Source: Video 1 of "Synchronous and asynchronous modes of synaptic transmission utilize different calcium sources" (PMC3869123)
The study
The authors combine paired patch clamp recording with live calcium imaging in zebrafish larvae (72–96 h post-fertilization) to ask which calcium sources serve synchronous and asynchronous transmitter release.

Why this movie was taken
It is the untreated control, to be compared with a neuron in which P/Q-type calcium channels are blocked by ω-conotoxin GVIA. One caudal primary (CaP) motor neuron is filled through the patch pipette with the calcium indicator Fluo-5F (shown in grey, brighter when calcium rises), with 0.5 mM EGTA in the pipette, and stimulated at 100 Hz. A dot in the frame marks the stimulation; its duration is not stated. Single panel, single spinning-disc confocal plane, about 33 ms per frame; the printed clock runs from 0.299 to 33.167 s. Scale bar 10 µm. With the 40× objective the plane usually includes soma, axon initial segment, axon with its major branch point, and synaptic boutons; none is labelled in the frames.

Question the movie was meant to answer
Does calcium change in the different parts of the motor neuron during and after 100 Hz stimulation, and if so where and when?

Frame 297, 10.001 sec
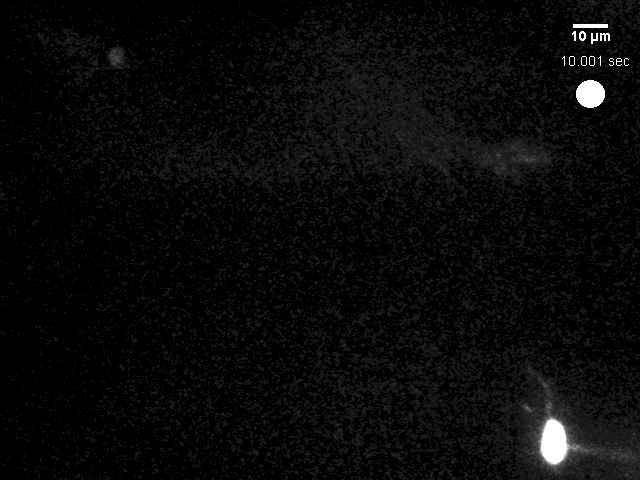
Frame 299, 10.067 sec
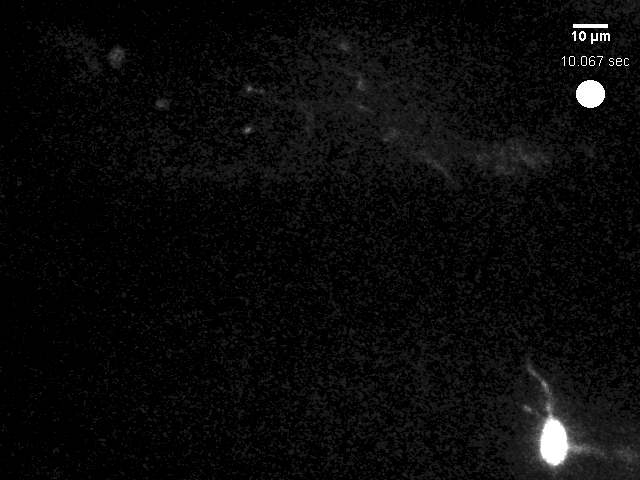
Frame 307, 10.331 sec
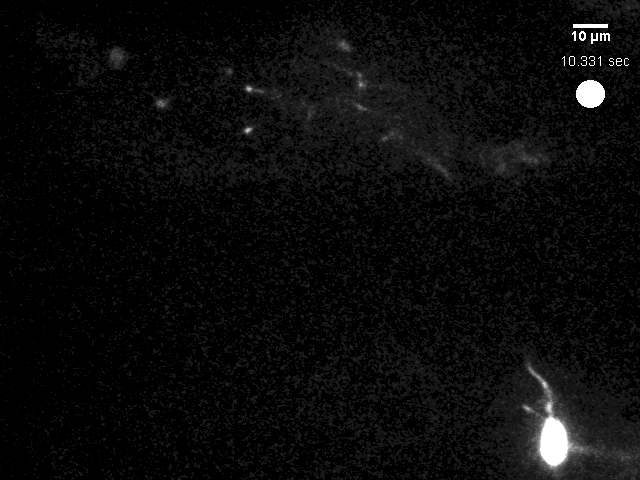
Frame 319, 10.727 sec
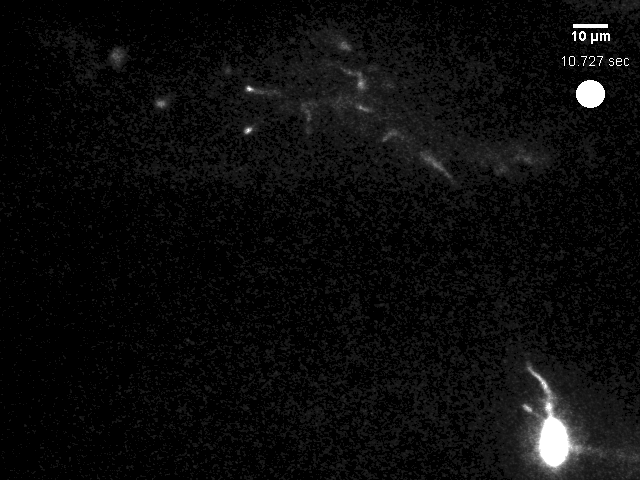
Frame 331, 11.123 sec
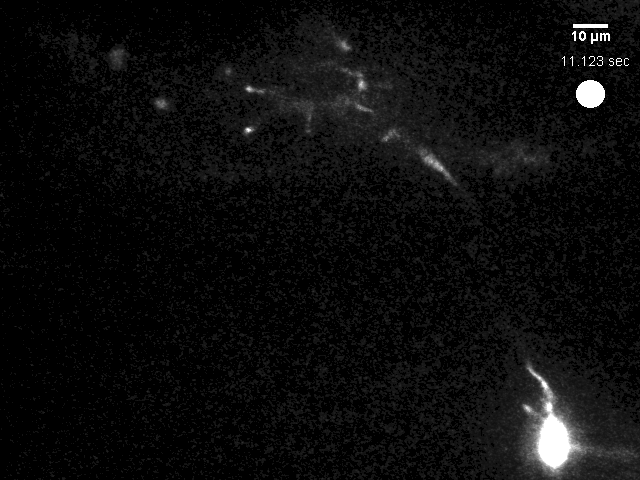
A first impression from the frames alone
Trunk calcium rises late and accelerates although spikes must already have passed through it to reach the boutons. Seen: fine branches and distal spots brighten by 10.067 s and then rise ever more slowly, while the trunk hardly changes until about 10.7 s and then climbs steeply to the display limit. Established: a compartment with constant influx and linear clearance should rise fastest at first, even with a low surface-to-volume ratio. Inference: a delayed source is needed, or a buffer must first fill. Saturation of high-affinity EGTA (0.5 mM in the pipette) in a compartment with low influx per volume could by itself make low-affinity Fluo-5F appear to switch on late, so store release is not the only candidate. Growing channel entry, sodium-driven reversal of exchange, and a calcium wave from the proximal axon are others.

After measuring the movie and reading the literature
Axon trunk calcium lags the nerve endings
In one untreated zebrafish motor neuron driven at 100 Hz, calcium jumped at once in the nerve endings but rose only slightly in the axon trunk at first and sped up about a second later; filling of the calcium buffer added through the pipette could explain the trunk, but this was not tested.

The cause of this delay was not tested: no control movie varies EGTA, stops the train early or adds a blocker, and only one control neuron is available. The observation itself is sound for that neuron. All six measured spots beyond the trunk reach 20% of plateau within 0.15 s; both main trunk ROIs take 0.75-0.88 s. In pixels that never saturate, trunk slope climbs from 22-34 to 58-63 grey levels/s at 1.14-1.27 s. An off-cell patch stays flat. The trunk is not silent at first: a small prompt step suggests that spikes bring calcium in from the start, though blur may add to it.

The first reader offered a delayed source or a filling buffer. I modelled the buffer. Steady influx into 0.5 mM EGTA reproduces the trunk's late acceleration; without EGTA it vanishes. It still fits better with buffer constants held at ordinary values. That shows that filling would suffice for the trunk, not that it happens. Against it, free fits ran to their limits, the decay tail is missed, and the peak slope is underestimated. The idea that boutons escape because of larger influx came out mixed: with shared efflux all five boutons need more influx, but their fits are poor, and with free efflux the ranking is inconsistent. Boutons may also clear calcium faster.

In the single GVIA movie, the trunk rises twice as steeply as the model permits, and the rise then spreads outward through the branches. An additional axonal source, as the authors propose, is likely there. It may also contribute in the control, but the control trace does not demand it. No wave runs down the control trunk: midpoints show no order over ten segments, and a reverse trend over the proximal eight, which weakly favours the arbor side.

The source paper names axon and branch points as the secondary source and reports that 5 mM EGTA delays even control boutons. It does not describe the control trunk: Figure 5B omits it, and three of 47 control points near 1 s in Figure 7E pass without comment. Figures 6, 8 and 9 show bouton averages or toxin-treated cells.

Verdict: seen, a late-accelerating trunk in one control neuron; inferred, partial explanation by added EGTA; open, whether the secondary source joins. The decisive test is trunk timing in several untreated cells at 0, 0.5 and 5 mM EGTA, with some trains stopped at 0.7 s: filling alone predicts no later rise.

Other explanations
1. The authors' off-synaptic source switching on in the control trunk. For: in 1 of 1 GVIA movie the trunk rises abruptly and the rise then moves out through the branches, 2.24 to 3.63 s, about 70 um/s if the scale equals Video 1. Fig. 8C and 9 also show delayed accelerating rises, in GVIA only. Against: not required by the control trace. Alone 12%; jointly with EGTA 30% (counted above).
2. Wave from proximal axon into the control trunk. Against: no proximal-to-distal order. Over all 10 segments rho -0.12, p 0.75; over the 8 proximal ones rho -0.81, p 0.015, the opposite direction (adjacent segments, chosen afterwards). Mid-axon too dim to time. 3%.
3. Calcium arriving from the arbor. The same -0.81 trend favours it weakly, which corrects my earlier statement that there was no order; the two segments nearest the arbor are late again, against it. 5%.
4. Store release. Thapsigargin, 2-APB, xestospongin-C without effect and ryanodine variable, but in GVIA fish; untested in control. 4%.
5. Reverse Na/Ca exchange or growing channel entry. Untested. 5%.
6. Clipping, focus or dye artefact. Unsaturated pixels keep the shape; off-cell patch flat. 1%.

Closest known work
Nearest: PMC3869123 (source; opened). Same cell type, dye and stimulus; reports a delayed, EGTA-sensitive off-synaptic axonal source. Left as new: the late acceleration of the control trunk relative to its own boutons, in one neuron.
PMC4889576 (opened, keyword passages): mouse peripheral axon shafts, calcium rises in about 8 ms through N/L channels. Same: shaft entry with spikes. Differs: no late acceleration in the passages seen.
PMC4285738 (opened, keyword passages): frog terminals, 50 Hz trains with buffer modelling; not trunk.
PMC7837115 (opened, keyword passages): ryanodine-receptor release from axonal ER after ATG5 loss; different preparation.
PMC2603473 (search abstract only, not opened): buffer saturation gives supralinear calcium in Purkinje dendrites; same principle.

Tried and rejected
Clipping, drift, splicing as cause: rejected. Proximal wave in the control trunk: not found; trend over 8 segments is opposite, over 10 none. The same kymograph method does find the GVIA wave. Delayed second component in boutons: delayed and undelayed fits about equal, no claim. Joint rise-and-decay model: poor, parameters at bounds. One shared-efflux model for trunk and boutons: right order of influx, poor bouton fits, so not claimed as an explanation of both. First-report likelihood of 50% for EGTA alone lowered to 40%.

